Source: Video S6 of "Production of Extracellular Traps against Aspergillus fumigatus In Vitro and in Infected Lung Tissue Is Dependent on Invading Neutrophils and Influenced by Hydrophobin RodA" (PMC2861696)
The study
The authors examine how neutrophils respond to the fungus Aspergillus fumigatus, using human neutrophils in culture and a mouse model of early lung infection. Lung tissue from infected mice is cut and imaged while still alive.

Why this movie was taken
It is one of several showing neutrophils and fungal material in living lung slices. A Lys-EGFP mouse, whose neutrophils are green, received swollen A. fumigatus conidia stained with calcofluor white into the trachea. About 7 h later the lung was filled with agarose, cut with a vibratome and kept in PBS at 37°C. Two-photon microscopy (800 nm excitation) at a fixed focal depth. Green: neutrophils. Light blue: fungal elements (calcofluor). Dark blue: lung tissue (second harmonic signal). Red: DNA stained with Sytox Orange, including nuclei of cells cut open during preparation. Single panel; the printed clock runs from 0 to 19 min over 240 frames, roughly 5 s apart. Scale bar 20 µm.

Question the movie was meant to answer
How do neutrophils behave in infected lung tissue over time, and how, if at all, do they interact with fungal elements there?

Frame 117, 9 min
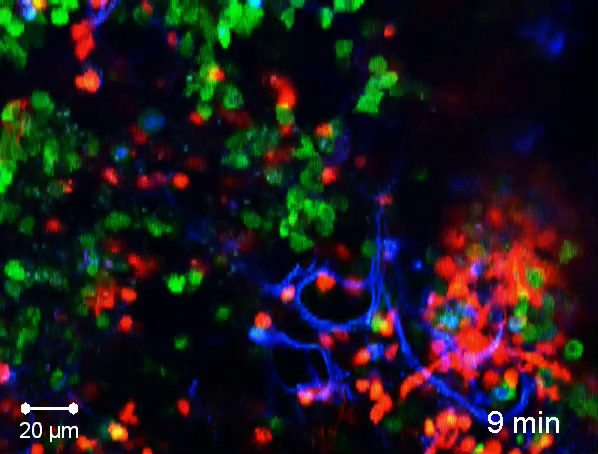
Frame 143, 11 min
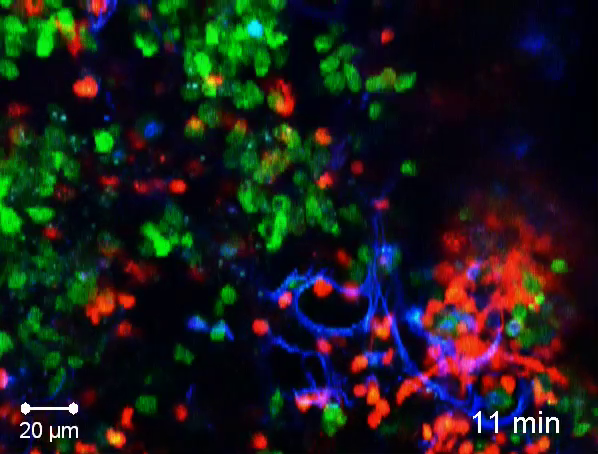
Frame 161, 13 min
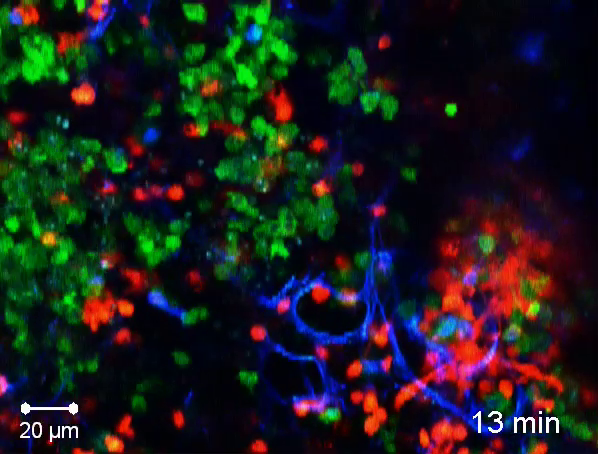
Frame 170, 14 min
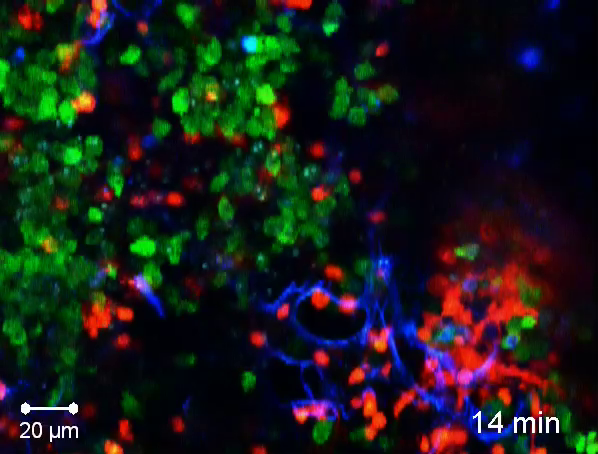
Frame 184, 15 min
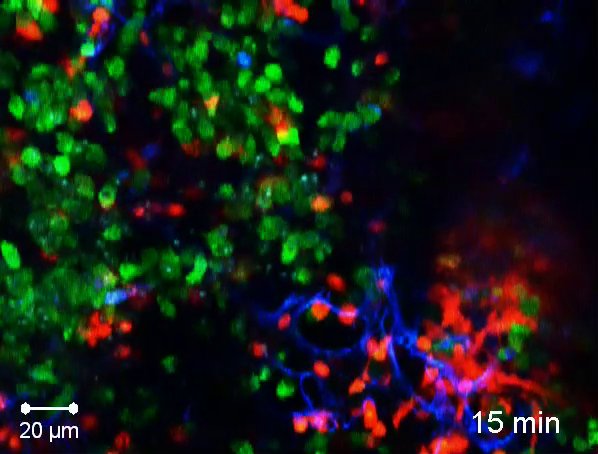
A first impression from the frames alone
Elongated calcofluor or collagen-like object detaches from an alveolar wall and is delivered to a neutrophil group. Frames: a rounded body at the wall gains EGFP-positive neighbours, comes free with a tail by about frames 137-143, and crosses the dark airspace. It turns and stops among neutrophils by about frames 185-196. My earlier notes put the net path at about 60 µm past the tissue, at near-constant speed. Inference: several neutrophils probably pull or carry material too long for one cell and add it to an existing group, which would concentrate fungus. The tail looks more like second harmonic than calcofluor signal, and the wall's collagen fades as the object appears. The cells may therefore be moving a torn matrix strand, perhaps with a spore attached, which would be equally unexpected.

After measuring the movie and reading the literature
Fungus-like rod travels with neutrophils to their group
In one living slice of infected mouse lung, one rod about 17 µm long, most likely a sprouting fungal spore, crosses an air space with neutrophils against it and ends in a larger neutrophil group, which is the event the authors made the movie to show.

First, what is untested: whether the neutrophils supply the force, whether several pull together, and whether the cargo is fungus. Z-stacks, spectral separation or an untouched interval would be needed; none exists in this movie. The evidence is one rod in one slice.

The movement is real. From about frame 99 a blue thickening moves along a strand of alveolar wall, passes a fixed nucleus and is free by frame 129-135. It crosses the dark air space, turns, and lies among lower-left neutrophils by about frame 180-192. The whole path is roughly 50-60 µm, depending on how the scale bar is read; the tracked free part is 41 µm net after drift correction.

The reader's 'near-constant speed' needs amending: about 6 µm/min, then 11-14, then about 5 at the group. This brackets the 9.8 µm/min given for neutrophils in another slice. A nearby nucleus hardly moves and 8 distant cell tracks share no leftward drift, but three closer tracks do go left, so local flow is unlikely rather than excluded.

A green region touches the rod in 20 of 21 sampled frames from 120 to 180, all in one focal plane. Two separate cells are present early. At frames 156-165 one cell at the rear moves with the rod; the rod then travels on after losing it, by now against the group. Several cells at once, a relay, or cells outside the plane all remain possible.

The reader suspected torn collagen. The tail does have collagen colour, the bulb's extra red is not present in every frame, blue is partly saturated, and wall signal beside the nucleus drops afterwards. Yet calcofluor and second harmonic share one detector, round bodies here are equally dark blue, the main strand survives, and the rod keeps a length of 16-18 µm with a bulb and thinner tube, like germlings in Video S10. A germinated spore is the best reading; a spore with attached matrix is not excluded.

The source paper reports exactly this. The Video S6 legend, the text and Figure 5D describe cooperative transport of this object. Sampled frames of S10 show a parallel in culture; S4, S5 and S7 show no second case. This is the movie's intended result. New here are only a speed profile, a contact count and the caution that colour alone does not prove the cargo is fungal.

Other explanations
1. Torn matrix strand, perhaps with a spore attached, about 0.12. For: tail colour equals collagen; emergence along the wall; signal loss beside the nucleus; conidia were stained before infection, so a new germ tube need not be bright. Against: main strand remains; constant bulb-and-tube shape; bulb colour in some frames; dark blue is not specific to collagen here.
2. Passive drift, flow or recoil, about 0.06. Against: a fixed nucleus moves far less and in another direction; 8 tracks of cells kept more than 12 µm away average (-1.0, +1.7) µm/min, SD 4.2 and 2.5; speed rises after a slow phase, unlike recoil. For: three nearer or nearby tracks do go left at 5-9 µm/min (two are probably the cells touching the rod, the third stays 15 µm away), so local flow or shared attraction is not fully excluded. 
3. Focus change imitating the movement: below 0.02 for the whole path. The focal plane does shift and may shape the first appearance (99-117) and the end.
4. Given neutrophil transport: one carrier or a relay instead of several cells at once. Not excluded, roughly even. Only one separate cell is in plane in 4 of 4 sampled frames at 156-165, at the rear, while speed stays near 12 µm/min; the bulb also carries green, and cells out of plane are unseen.

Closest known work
PMC2861696 (source; passages and Fig 5 opened): same event, same object, same conclusion. Left as new: only a speed profile, a contact count and the colour caution.
PMC6746390 (passages opened): zebrafish neutrophils hand single conidia to macrophages; a different transfer, no group hauling described in the passages read.
PMC7184738 and PMC12256248 (search abstracts only): neutrophil swarming on fungal clusters or hyphae, with no transport of the fungus mentioned there.
The authors' reference 4, in vitro '2-D phagocytosis', is cited as highly reminiscent; searches did not return it and it was not read.

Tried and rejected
Bystander flow test: no common drift in 8 distant tracks, but three closer tracks move left. Tail-against-collagen colour: equal, and not decisive because equally dark-blue round bodies exist and blue is clipped. Wall-strand loss: not along the main strand, but present beside the nucleus. S9 opened as a fungus-without-EGFP colour control, but the file contains another stack. Literature searches for leukocytes dragging collagen returned nothing relevant.

